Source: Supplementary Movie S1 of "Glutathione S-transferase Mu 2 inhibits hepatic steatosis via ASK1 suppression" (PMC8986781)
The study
The authors ask what the drug-metabolising enzyme GSTM2 (glutathione S-transferase Mu 2) does in liver fat storage, using mice and human HepG2 liver-derived cells in which GSTM2 is removed, lowered or overexpressed. In the cells they examine the number, size and growth of lipid droplets.

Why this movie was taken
It is the GSTM2-knockdown half of a pair; the other movie shows negative-control cells. The cells (by the paper's text, HepG2 carrying a GSTM2 RNAi construct) were kept in oleic acid medium for 12 h, washed, and stained with BODIPY for 20 min. BODIPY (green) marks lipid droplets. Live fluorescence imaging, 63× oil objective, single panel, one image every 15 s; the red clock at top left runs from 0 to about 17 min 15 s. The red arrows were added by the authors, and the text does not explain each one. No scale bar is visible in the supplied frames, and the genotype is not printed there.

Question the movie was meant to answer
How do lipid droplets in GSTM2-knockdown cells move and behave relative to one another over time?

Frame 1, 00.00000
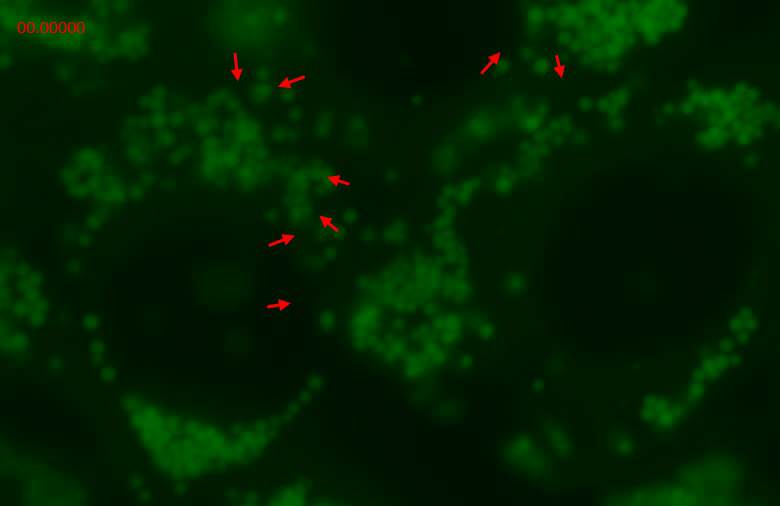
These are HepG2 cells, reported to carry a GSTM2 knockdown, that have spent 12 h turning oleic acid into stored fat. In such cells, enzymes of the endoplasmic reticulum esterify the fatty acid into triacylglycerol, which buds into the cytoplasm as droplets wrapped in a phospholipid monolayer and coat proteins such as perilipins. BODIPY partitions into the neutral-lipid core, so it reports where fat is stored but not the coat, the cytoskeleton or GSTM2 itself. Droplets generally jiggle by thermal motion, travel along microtubules, dock with one another, and enlarge by local synthesis, by lipid transfer across contacts or by fusion. The movie asks how they move and interact when GSTM2 is low.

At the start, the cells are heavily loaded with many small droplets of fairly similar size rather than a few large ones. Most are packed into clusters beside large unstained ovals, probably nuclei, and single-file chains trace parts of their rims, as expected where the nucleus excludes fat. Between clusters lie isolated droplets, which have the most room to move. Several arrows point at cluster edges or nearly empty cytoplasm, perhaps where droplets will arrive later. Touching droplets cannot yet be called fusing: one image cannot separate docking, merging and overlap in depth.

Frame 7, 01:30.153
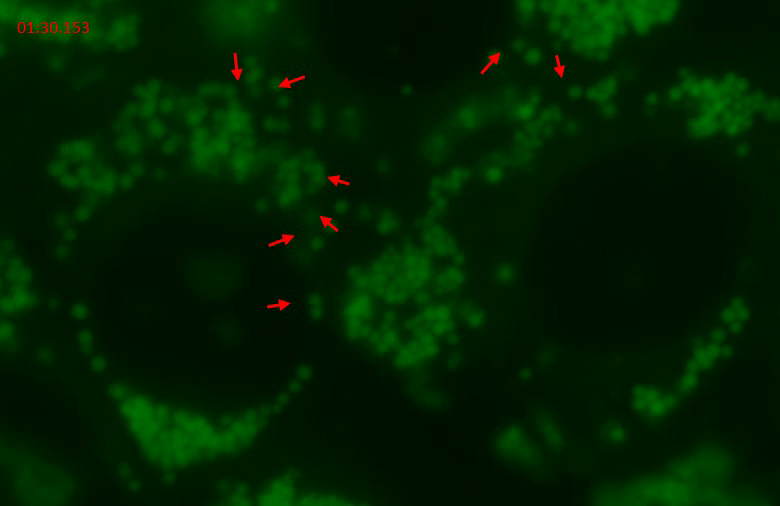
Over this minute and a half the droplets mostly hold their places relative to one another. Nuclei, clusters and isolated droplets all shift together, so that common movement is drift of the sample or the whole cells, not transport of fat. Within that moving frame, the large cluster between the two nuclei and the single-file chains along the nuclear rims keep their arrangement, with only small rearrangements, which suggests that the droplets are crowded or tethered, perhaps by contacts with neighbours, ER or cytoskeleton.

The clearest local change is an isolated spot beside the left nucleus, which looks single or slightly elongated until the last image, where it resolves into two touching droplets. A docked pair probably rotated into the focal plane or loosened; fission is not needed to explain it. No droplet pair can be seen merging into a larger one.

The arrows stay fixed while the cells drift, so droplets nearing an arrow need not be travelling within the cell, as I suggested earlier.

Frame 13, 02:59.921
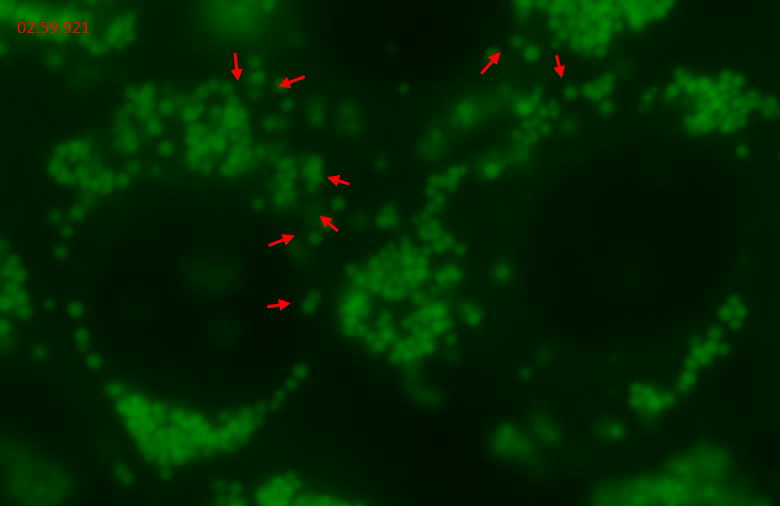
The droplets still move mainly by local regrouping, and contact between them does not quickly lead to merging. The docked pair beside the left nucleus shows this best: its two members stay together for the whole minute and a half while their shared axis tilts from nearly upright to oblique. The pair turns as a unit, so the droplets are probably held together by adhesion or a common attachment, and this supports the earlier reading of a rotating pair over fission.

Just above, the small cluster at the edge of the larger perinuclear mass reorganises. Its loose ring gradually separates into two groups, and the group on the outer side becomes more compact and brighter. Droplets there have probably packed together or moved into focus; fusion is possible, but no individual merger or clearly enlarged droplet can be resolved. The big cluster between the nuclei keeps its packing around a dark interior, and the chains along the nuclear rims keep their order, moving only with the slow common drift.

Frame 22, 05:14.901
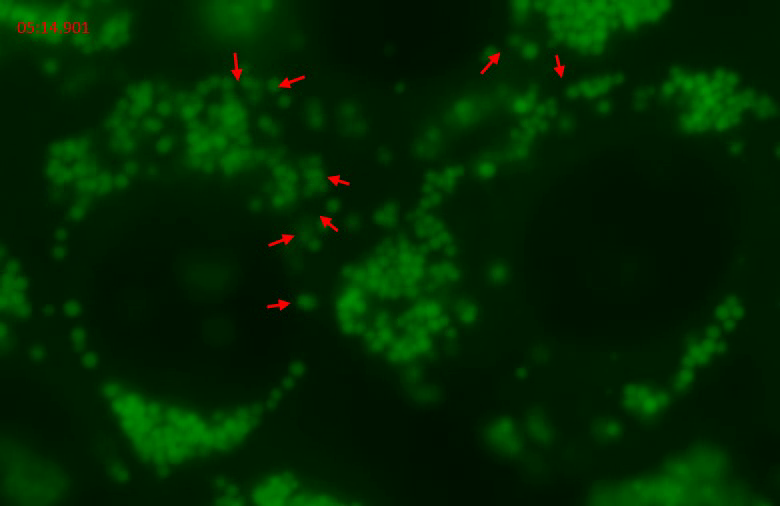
Droplets continue to make and loosen contacts without visibly merging. Above the right nucleus, a formerly separate droplet comes up against a neighbouring small group, and by about 4 min they form one short row that persists to the end of the interval. Individual droplets still show within the row, so this looks like docking or alignment, perhaps along a shared microtubule or ER strand, which BODIPY cannot reveal.

The pair beside the left nucleus keeps turning in the same direction, from oblique to nearly horizontal, and remains two-lobed. Contact has now lasted almost four minutes without rounding into one droplet, which suggests stable adhesion and a barrier to fusion in the intact monolayers.

The compact outer group above it loosens again by the end. That weakens my earlier suggestion of fusion there and favours reversible packing or movement in depth. Below it, a faint second spot emerges beside a lone droplet, probably rising into focus rather than newly formed.

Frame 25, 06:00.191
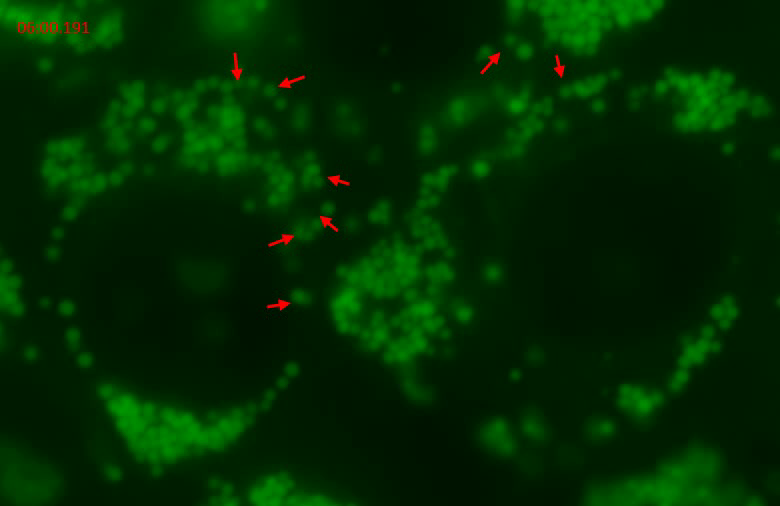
Small groups of droplets keep turning and repacking within 15 to 45 s, while the large cluster and the chains along the nuclear rims hold their order, so mobility still depends on how crowded or tethered a droplet is. The docked pair beside the left nucleus tilts slightly past horizontal, and one lobe now looks brighter, probably because it lies closer to focus. The pair is still elongated rather than round, so contact has outlasted another 45 s without visible fusion.

Just above it, the faint spots and the brighter droplet near them draw into a compact, short row. Several droplets probably docked there, although movement in depth could also bring them into view together. Across the gap, near the upper rim of the right nucleus, a blurred oblique group turns upright and sharpens within the last 15 s, another fast local reorientation or focus change.

The row above the right nucleus persists, which supports lasting attachment. No droplet visibly enlarges at a neighbour's expense, though slow lipid transfer could go undetected over this interval.

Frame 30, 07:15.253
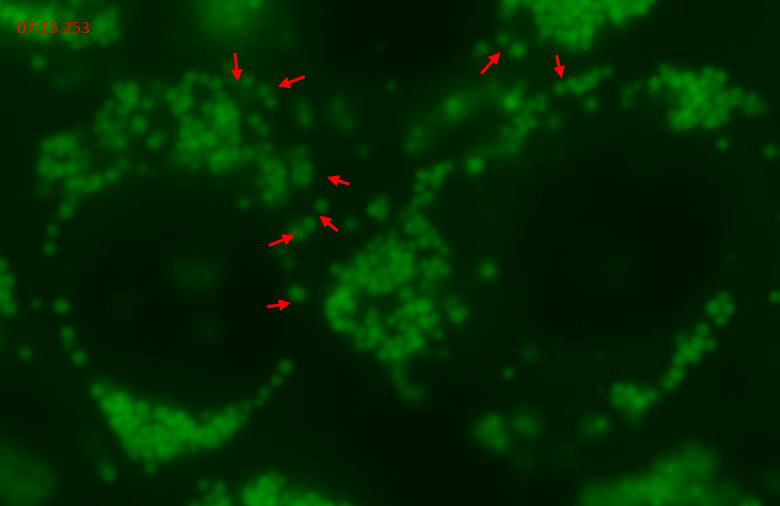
The droplets keep docking and repacking locally. At the outer edge of the mass above the left nucleus, beside one of the authors' arrows, two lone droplets have closed to about one droplet width by 6:15 and stay in contact to 7:15. In the short row beside the left nucleus, faint members sharpen within about 45 s into an oblique line of separate droplets whose upper end points toward the neighbouring lone droplet, and the line then holds. Lasting alignment favours docking or a shared track or ER attachment, though the sharpening suggests some droplets also rose into focus.

The docked pair below tilts a little further and looks more compact at times, but it becomes elongated again between those moments. Foreshortening as the pair turns in depth explains this better than fusion, which should not reverse.

Near the upper rim of the right nucleus, the group that had turned upright blurs and swings back to oblique within about 30 s, so that earlier turn was reversible. The large cluster, the rim chains and the row above the right nucleus persist. No merger or enlarged droplet is resolved.

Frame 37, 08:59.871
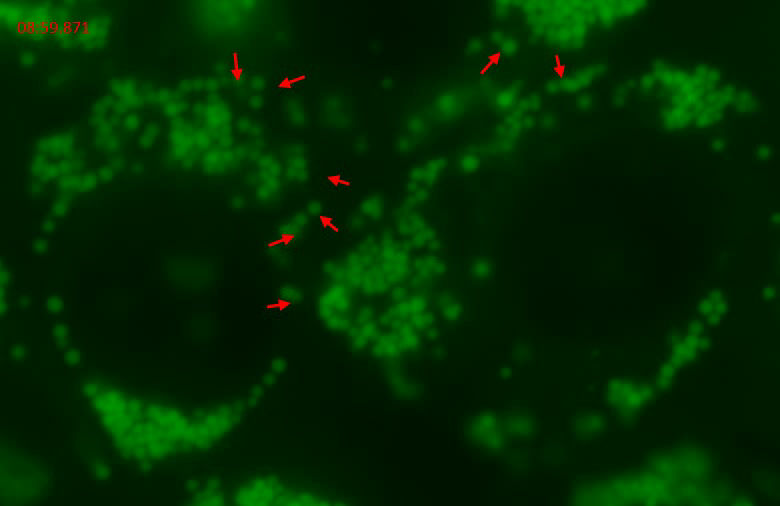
Droplets make and loosen contacts while keeping their separate identities. In the gap between the nuclei, a faint lone droplet closes most of one droplet width on the small three-cornered group just above the large cluster, ending against its edge. It moves opposite to the common drift, so this is real displacement within the cell. Thermal wandering could explain it, as could a short microtubule-driven step. At the outer edge of the mass above the left nucleus, the two droplets that had touched draw apart again, leaving a gap of about half a droplet width by 8:45, so their first contact was not firm.

Inside that mass, a spot that had looked single for about two minutes around 3:00 shows two clear lobes at 8:15 to 9:00. A docked pair can therefore turn end-on and pass for one droplet for minutes. The docked pair beside the left nucleus likewise looks nearly round at first, then becomes clearly elongated again.

The short row beside the left nucleus briefly bunches, then straightens within about 15 s, with the lone droplet almost in line beyond its upper end. Flexible docking or a shared attachment fits better than a rigid track. The crowded clusters and rim chains keep their order, with no merger resolved.

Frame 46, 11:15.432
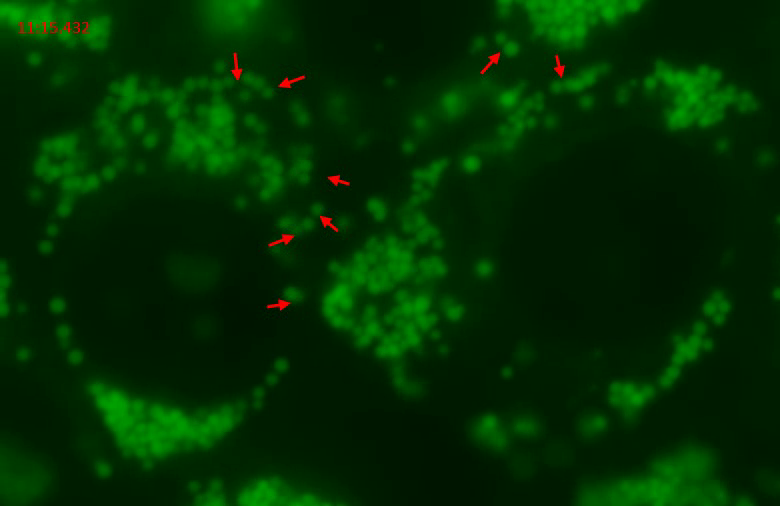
Contact between droplets is reversible in some places and lasting in others. In the gap between the nuclei, the faint droplet that had reached the three-cornered group backs away within about 30 s and then moves farther off than it began, so it was never firmly docked. Thermal motion or a short back-and-forth step on a microtubule would both fit.

At the outer edge of the mass above the left nucleus, by contrast, the two droplets that had separated touch again at 9:15 and this time stay together. A third neighbour joins by about 10:45, and the three hold as a short row, each still distinct, to 11:15. This lies between two of the authors' arrows, which probably mark such encounters. Above the right nucleus, at another arrow, a small droplet gradually closes on a larger, brighter one and touches it by 11:15.

The row beside the left nucleus bends from an oblique line into a shallow V within about a minute and then holds, as a flexible chain would. The docked pair below becomes almost round, then two-lobed again, so it still has not fused. The three-cornered group ends looking two-lobed, perhaps because a member turned out of view. The large clusters and rim chains keep their order.

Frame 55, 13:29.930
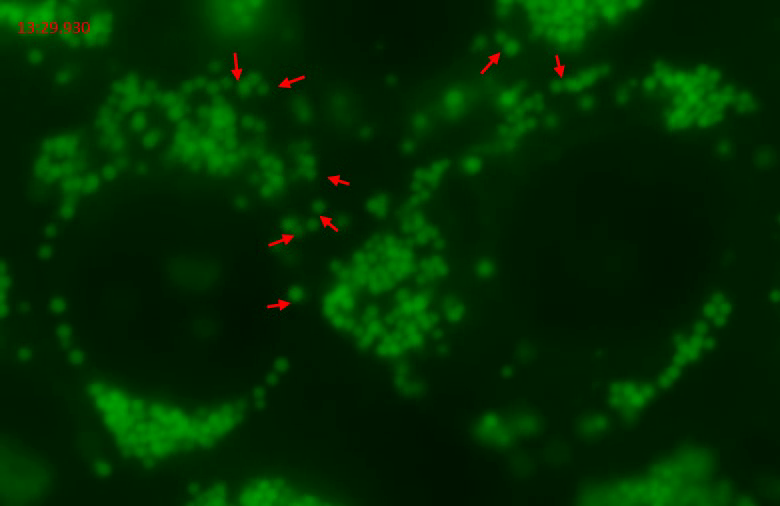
The docked pair beside the left nucleus now gives the best candidate for fusion. It is still clearly elongated at 12:00, turns round by the next image at 12:15, and stays round to 13:30. Its total BODIPY signal does not fall, so the partner has probably not been lost, and the round spot is slightly broader than the pair's short axis. Both fit two droplets pooling their fat. The speed fits too: in drug-induced fusion in cultured adipocytes, about three quarters of events produced a sphere within 10 s [PMC3009727]. But one droplet stacked behind the other would also conserve signal, and another pair in this cell looked round for about two minutes before its lobes returned. Whether they return here will be the test.

At the outer edge of the mass above the left nucleus, a fourth droplet joins the row of three by 11:30, and the four bend into an arc that holds without merging. In the gap between the nuclei, the small group regains its three corners by about 12:30, so its member had probably turned out of view.

The V-shaped row partly loosens: its left members bunch while the middle droplet stands apart. The large clusters and rim chains keep their order.

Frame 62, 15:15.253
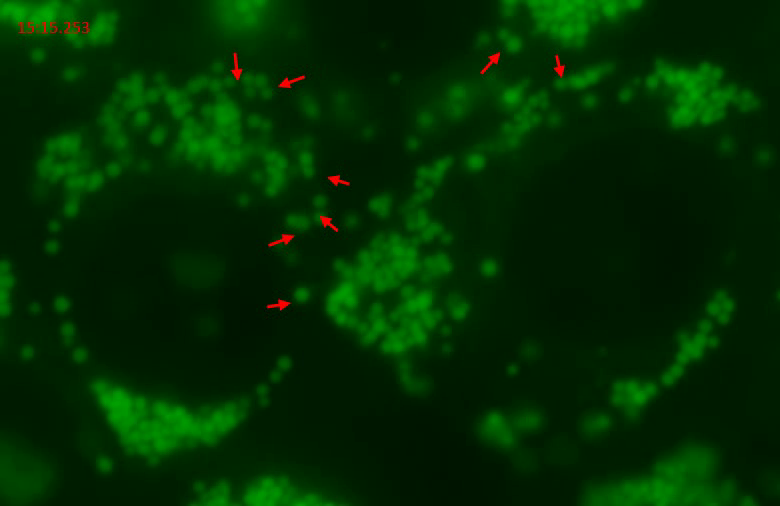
The former docked pair beside the left nucleus stays essentially round at every view of this interval, so the two lobes have not returned. Roundness has now lasted three minutes, far longer than this pair's earlier reversals, and fusion into one droplet becomes more plausible. The spot also stays slightly broader than the pair's short axis was, but no intermediate was resolved, and one member could still lie hidden in line behind the other. I would call it a probable merger at most.

At the outer edge of the mass above the left nucleus, the arc of four droplets folds into a compact two-by-two group by about 15:00, with all four still distinct. Beside the left nucleus, the bunched left members of the V-shaped row open by about 14:30 into two droplets side by side, while the middle droplet shifts toward the lone droplet at the upper end. In both places crowding again did not mean merging, and neighbours can exchange within loose attachments. The small group above them narrows into an upright stack, probably by turning or by losing members from focus. The large clusters and rim chains keep their order.

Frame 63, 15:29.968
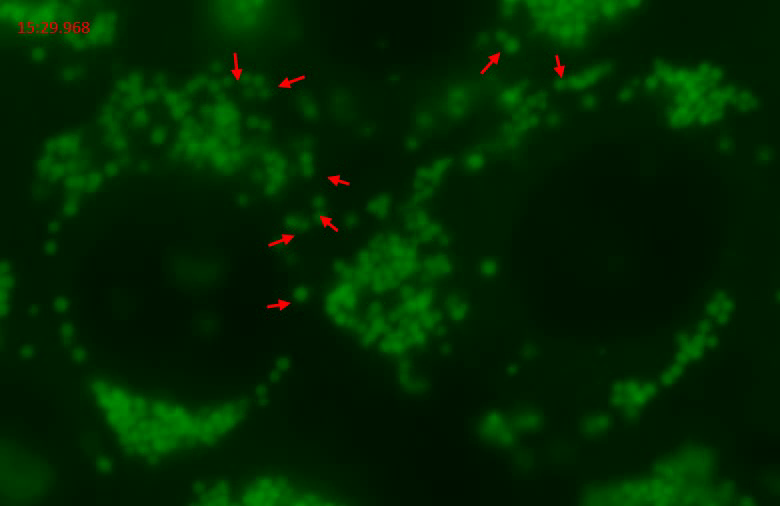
The droplets essentially hold their arrangement over these 15 s, which is the usual state of this system: contacts persist from one image to the next, and rearrangements are small and occasional. The former docked pair beside the left nucleus is still a single, nearly round spot with no second lobe. This adds a little to the case for a merger, but it has not grown visibly, so a partner hidden in depth remains possible.

Just above, the two droplets that had opened side by side stay in contact and distinct, at most tilting slightly. The middle droplet remains faint beneath the lone one, so their loose association also persists. The four-droplet group at the outer edge of the mass, the three-cornered group in the gap, the large clusters and the rim chains keep their order. The whole field dims by about 15% in this single step without losing sharpness, which points to a change in illumination or display rather than bleaching, refocusing or loss of stored fat.

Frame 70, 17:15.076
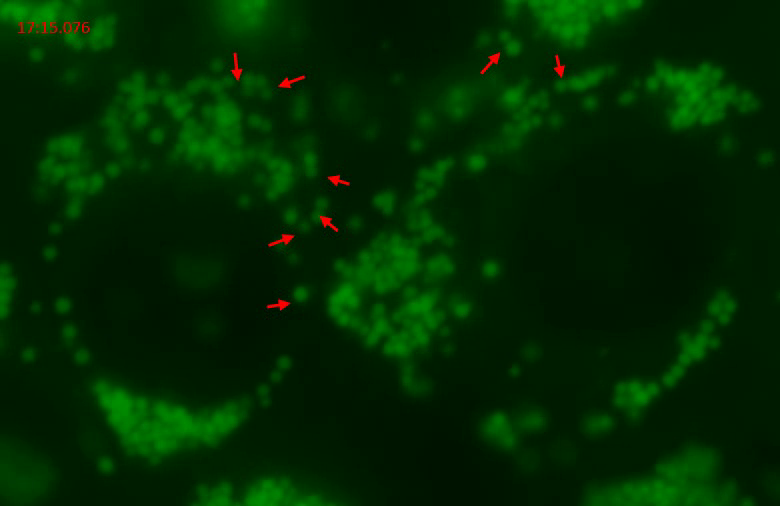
The droplets end the movie as they behaved for most of it, loosely associated and repacking without losing their identities. Beside the left nucleus, the two side-by-side droplets tilt and draw slightly apart by about 16:30. The one nearer that nucleus is then bright and separate, while its partner is fainter and lower, probably out of focus. With the middle and lone droplets they again trace a shallow V, which holds to the end, so this loose chain can bunch and reopen without merging. The four-droplet group at the outer edge of the mass and the touching pair at the arrow above the right nucleus also last to the end as separate droplets.

The former docked pair stays round to 17:15, more than five minutes after its two lobes were last seen. This strengthens the case for fusion, but with only slight broadening and no resolved intermediate, a hidden partner remains possible.

The large clusters and rim chains keep their order, so contact is common here but growth by merging is rare or slow over 17 minutes. Whether low GSTM2 causes this behaviour needs the control movie.

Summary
These HepG2 cells, reported to be GSTM2 knockdown, store fat loaded from oleic acid as many small, similar-sized droplets. Most sit in crowded clusters or in single-file chains along nuclear rims, and these hold their order from 0 to 17:15. Crowding or tethering to neighbours, ER or cytoskeleton probably limits their movement. Common drift carries whole cells one way until about 9:45, then partly back, so it is not fat transport.

Droplets at cluster edges dock, turn and separate. Above the right nucleus, a row forms by about 4:00 and persists. At the outer edge of the mass above the left nucleus, two droplets touch at 6:15, part by 8:45, rejoin at 9:15, gain a third member by 10:45 and a fourth by 11:30, and end as a compact group of four. Above the right nucleus, a small droplet touches a larger one by 11:15 and stays. Between the nuclei, one droplet approaches a small group by 9:00, then retreats. Beside the left nucleus, a loose row bunches and reopens. Below it, a docked pair turns from 1:30 to 12:00, becomes round by 12:15 and stays round to 17:15, a probable merger. Otherwise contact does not visibly become fusion.

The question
The movie answers partly. In these cells, droplets move mainly over short distances and often touch without losing their identities. Several of the authors' arrows lie where droplets meet and stay together (above the left nucleus, 09:15 to 17:15; above the right, 11:15 to 17:15), while the droplet between the nuclei (08:59 to 11:15) shows brief contact. The pair beside the left nucleus, elongated until 12:00 and round after, is the best fusion candidate. Its signal is conserved and it broadens slightly, but a partner stacked in depth is not excluded: another pair in this cell looked single for about two minutes around 3:00, then showed two lobes at 9:00. Rare fusion agrees with fibroblasts, where no unequivocal fusion was seen in 5 to 30 min without a stimulus [PMC3009727]. Lipid transfer too small to see is not excluded.

In the authors' control movie, droplets are also clustered. Over one minute, after removing drift, the median droplet shift was about 0.04 droplet widths there and 0.08 here. That hints at looser packing in the knockdown, but these are single fields with different signal quality, so it cannot be attributed to low GSTM2 without counts across many cells.

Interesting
First, faint, smooth patches stay inside the left nuclear area and drift with it from 0 to 17:15. The largest is about four droplet widths across. Nuclear lipid droplets occur in HepG2 cells and hepatocytes, but in rat hepatocytes they were smaller than the cytosolic ones [PMC5268491], so weakly stained nucleoli or blurred fat above or below the nucleus look likelier. Confidence is high that they persist, low on identity. Confocal z-stacks with DNA, lamin and nucleolar markers would decide.

Second, the single-file chains keep their order along the nuclear rims while edge droplets repack. Droplets may be anchored to perinuclear ER or a filament cage, or simply confined in thin cytoplasm. I am confident of the stability, unsure of the cause. Co-imaging ER, vimentin and microtubules, then disrupting the filaments, would test this.

Third, the large cluster between the nuclei keeps a dark interior from the start, and the mass above the left nucleus surrounds a rounder one, clear from about 7:30, holding two bright spots. Another organelle may exclude droplets there, or droplets may lie out of focus. Confidence in an organelle is low; z-stacks with Golgi, lysosome and mitochondrial markers would test it.

